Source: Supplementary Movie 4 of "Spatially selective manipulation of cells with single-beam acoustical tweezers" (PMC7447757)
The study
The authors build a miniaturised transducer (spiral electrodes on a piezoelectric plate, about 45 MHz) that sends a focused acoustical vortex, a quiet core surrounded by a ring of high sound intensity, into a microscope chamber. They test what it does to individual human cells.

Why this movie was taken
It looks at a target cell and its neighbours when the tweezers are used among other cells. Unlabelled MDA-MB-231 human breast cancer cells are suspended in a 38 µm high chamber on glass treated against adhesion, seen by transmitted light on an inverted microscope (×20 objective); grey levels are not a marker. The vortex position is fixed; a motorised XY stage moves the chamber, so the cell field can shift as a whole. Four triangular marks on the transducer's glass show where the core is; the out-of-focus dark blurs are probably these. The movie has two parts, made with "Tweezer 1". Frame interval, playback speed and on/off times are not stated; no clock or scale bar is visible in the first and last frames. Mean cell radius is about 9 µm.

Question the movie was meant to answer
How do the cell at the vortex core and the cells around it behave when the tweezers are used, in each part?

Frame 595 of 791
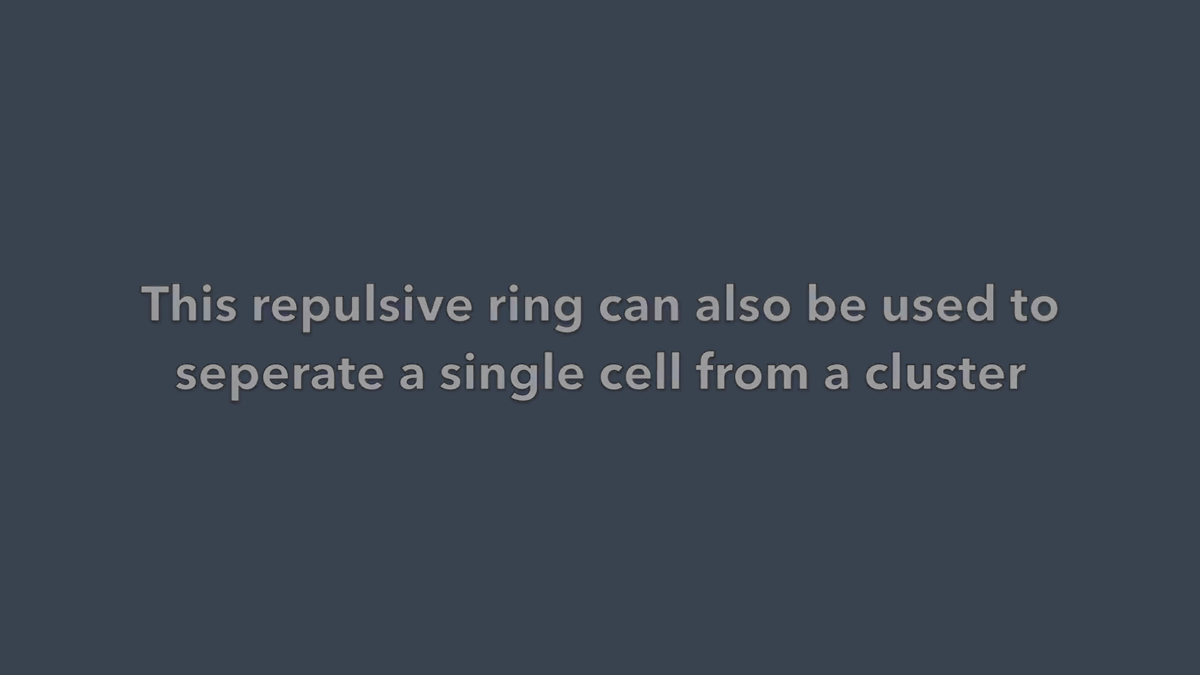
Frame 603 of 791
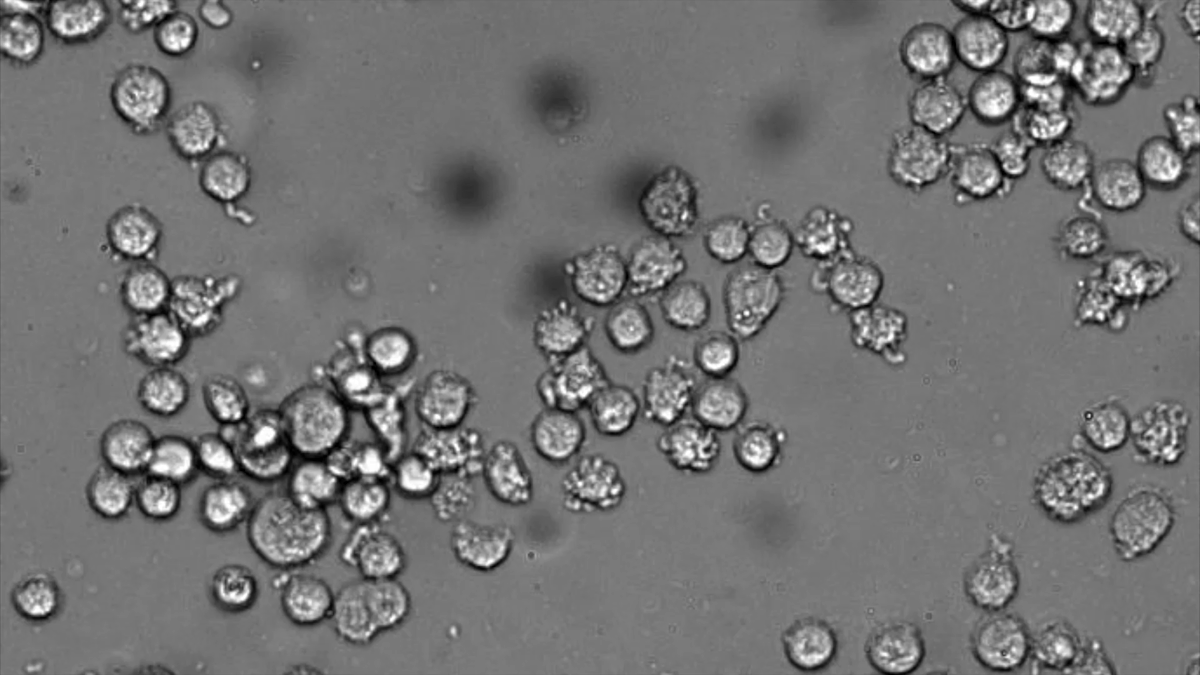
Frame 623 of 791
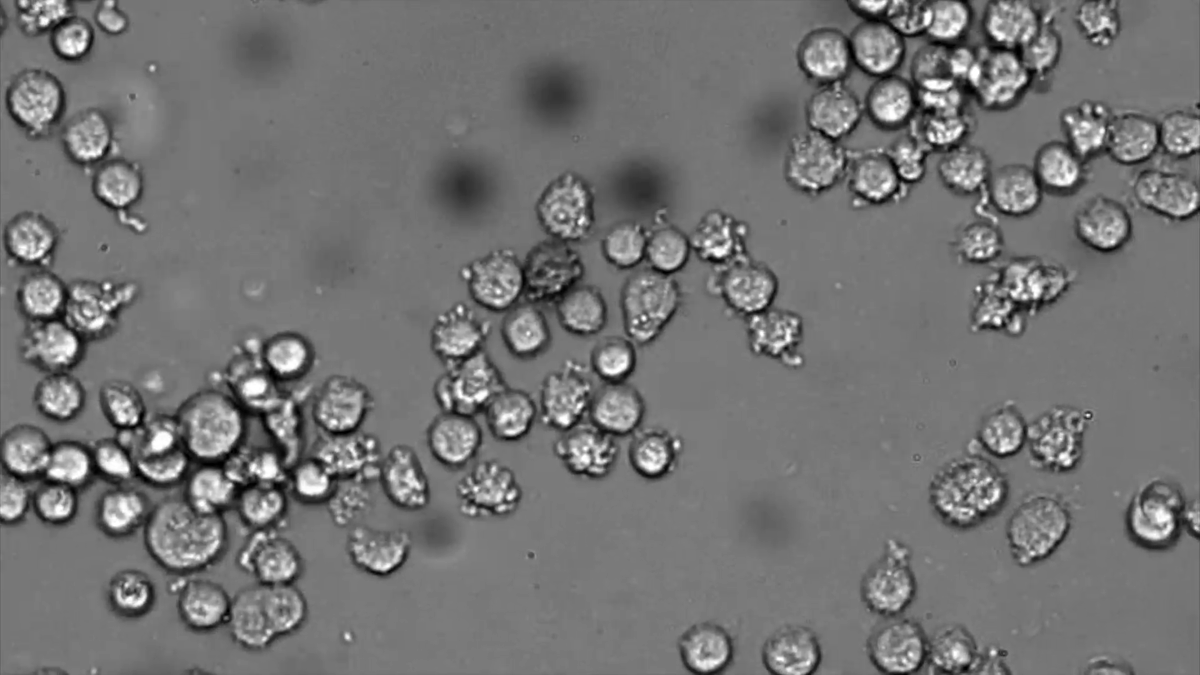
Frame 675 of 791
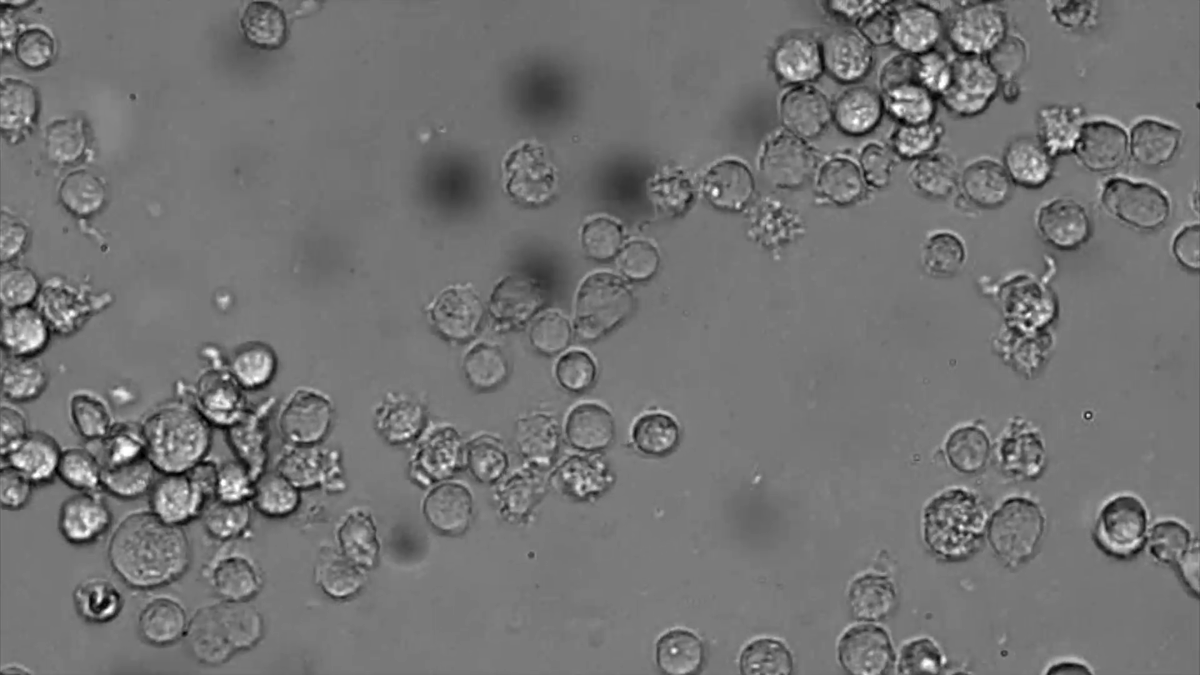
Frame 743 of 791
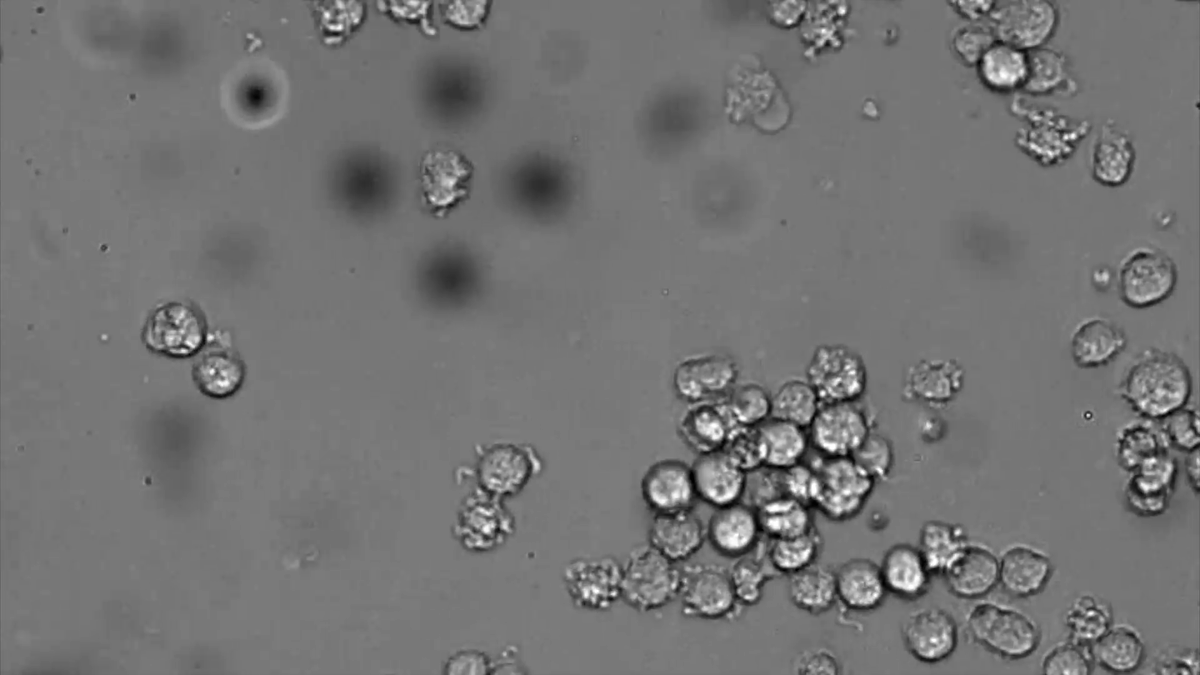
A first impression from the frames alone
Switch-on moves distant cells more than near ones and flattens a compact group into a row. Seen: when the target is drawn in, cells within about two diameters of the core keep their arrangement and shift little. A group three to five diameters out goes from a compact patch (637) to a roughly straight row facing the core (653), and keeps that row (668-675). The row is flat, not an arc centred on the core. Known: 45 MHz sound in water has a wavelength of about 33 µm, so these cells lie well over one wavelength out, beyond the first ring. Inference: an outer lobe or line of the spiral source's field, or a recirculating streaming cell, acts there. The response is not a simple decay from a single repulsive ring, so selectivity may need mapping farther out than the ring.

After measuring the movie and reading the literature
Tweezer's outer field moves cells beyond first ring
When the sound tweezer starts, 11 cells in a lower group, about 90-160 micrometres out, move farther on average than 6 closer neighbours and spread into a thinner band, while the closer ones jump almost as fast at first and then stop; secondary sound rings mentioned in the paper may explain this, but our force test did not confirm it.

First, what is missing: no test here establishes the cause. The force test that could be run did not support the leading explanation, and the power, timing and acoustic map of this device are not given.

What is seen is one switch-on event. When the tweezer comes on, the target is drawn to the core and the loose cluster below it rearranges. I tracked the cells and removed stage motion using 12 reference cells, mostly in large aggregates. Almost nothing moves before frame 631; between 631 and 635 the target, the nearest cells, the lower group and a chain on the right all start together.

The first reader's contrast holds in part. Net movement by 653 averages 13 px for 6 near cells and 41 px for 11 lower cells (p=0.010). But in the first step the near cells move almost as fast (7.1 v 8.4 px), then stop. Distance itself predicts poorly (Spearman p=0.18), and two lower cells at the same radius moved 79 and 6 px. The lower group thins, its vertical spread falling from 42 to 29 px over nine cells, yet ends as a band about two cells deep. A straight line and an arc centred on the core fit about equally well.

The leading explanation, at about 45%, is the tweezer's secondary rings. The authors state that a weaker second ring can affect free cells at large power, and that Tweezers 2 and 3 have weaker secondary rings than Tweezer 1, used here. Their plotted force changes sign beyond the first ring, but for another transducer. A simple model of Tweezer 1 puts a quarter of the first ring's intensity in the second, with quiet annuli near 68 and 124 um; 7 of 11 lower cells move toward the outer one. The reader's 33 um water wavelength is not the lateral scale: convergence in the glass sets it.

Several results go against it. Predicted push or pull matches 11 of 21 cells at the measured scale and 15 of 21 at best, no better than shuffled data (p=0.27). Four lower cells move away from the annulus, and near cells do not gather at theirs. Movie 2, same tweezer with sparse cells, shows repulsion at 45-65 um but nothing detected beyond 85 um; Movie 5 was not interpretable.

Contact or adhesion may explain the contrast: near cells touch one that hardly moves, and one is stretched toward it. Streaming is possible: 20 of 22 moving cells turn the same way, but in one sector only, and not in part 1.

The finding is ordinary: a visible, unquantified instance of something the authors mention, with the caveat that their force map is for another device.

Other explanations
(1) Contacts and uneven adhesion make the near/far contrast (about 30% as main cause; probably contributes). For: near cells touch a dark cell that moved under 2 px (631-653); neighbour a2 becomes tear-shaped toward it in 635; L1 and L8 differ at equal radius. Against: alone it gives no outer driving force. Adhesion itself was not tested.
(2) Streaming roll or swirl (about 15%). For: 20 of 22 moving cells turn anticlockwise; R3 and R10 move 25-30 px outward at 485-510 px (R3 track is poor, minimum correlation 0.54). Against: only lower and right sectors hold cells, touching cells are not independent, part 1 shows no consistent turning sign, and large aggregates nearby stay still. No tracers.
(3) Cell-cell secondary radiation force or pushing along chains (about 8%; may contribute). The L cells touch. Not separately tested.
(4) Stage motion, focus or editing artefact (about 2%). Stage motion is removed to about 0.3 px/step after onset. The later contrast loss affects the whole field and looks like refocusing. Onset is sharp and differs between cells, so not a splice.

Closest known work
PMC7447757 (source; opened): same device, same general claim that a second ring can affect free cells; differs in giving no cell map for Movie 4 and only transducer 3's field. PMC6461452 (opened by passages): earlier focused-vortex tweezers; says cylindrical vortices have spurious secondary rings that can trap particles and limit selectivity, and quantifies their fast radial decrease in a spherical vortex; differs in using 75 um-radius polystyrene particles, not cells. PMC9221473 (search abstract only): particle rings and clusters from travelling SAW vortices in droplets; different geometry. What is left as new: only a measured displacement record for this one event and the mismatch between the published map's device and the movie's device.

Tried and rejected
Stage motion as cause: rejected by reference cells. Lower group starting before target: not seen; all groups start within 631-635. Steady decay with radius: not seen, but neither is a clean rise (Spearman p=0.18). 'Flat, not an arc': not resolvable. The 33 um water wavelength as the lateral scale: inapt; lateral wavenumber is set by convergence in the glass (3500/47 = 74 um; a check plus established refraction). Sign-of-force test: failed (11 of 21 at the mark-derived scale, best 15 of 21, p=0.27; 33-71% over the scales tried). Part 1, 1816 pairwise residuals: mean outward at 80-220 px, about zero at 220-260 and inward at 260-420, suggestive only; the bootstrap repeat returned no output, so no confidence interval, and it could not be rerun within the call limit. Tracks with poor correlation (R3 minimum 0.54, L5 0.62, L10 0.67) carry extra error. Movie 5 tracker mostly returned objects with near-zero motion.

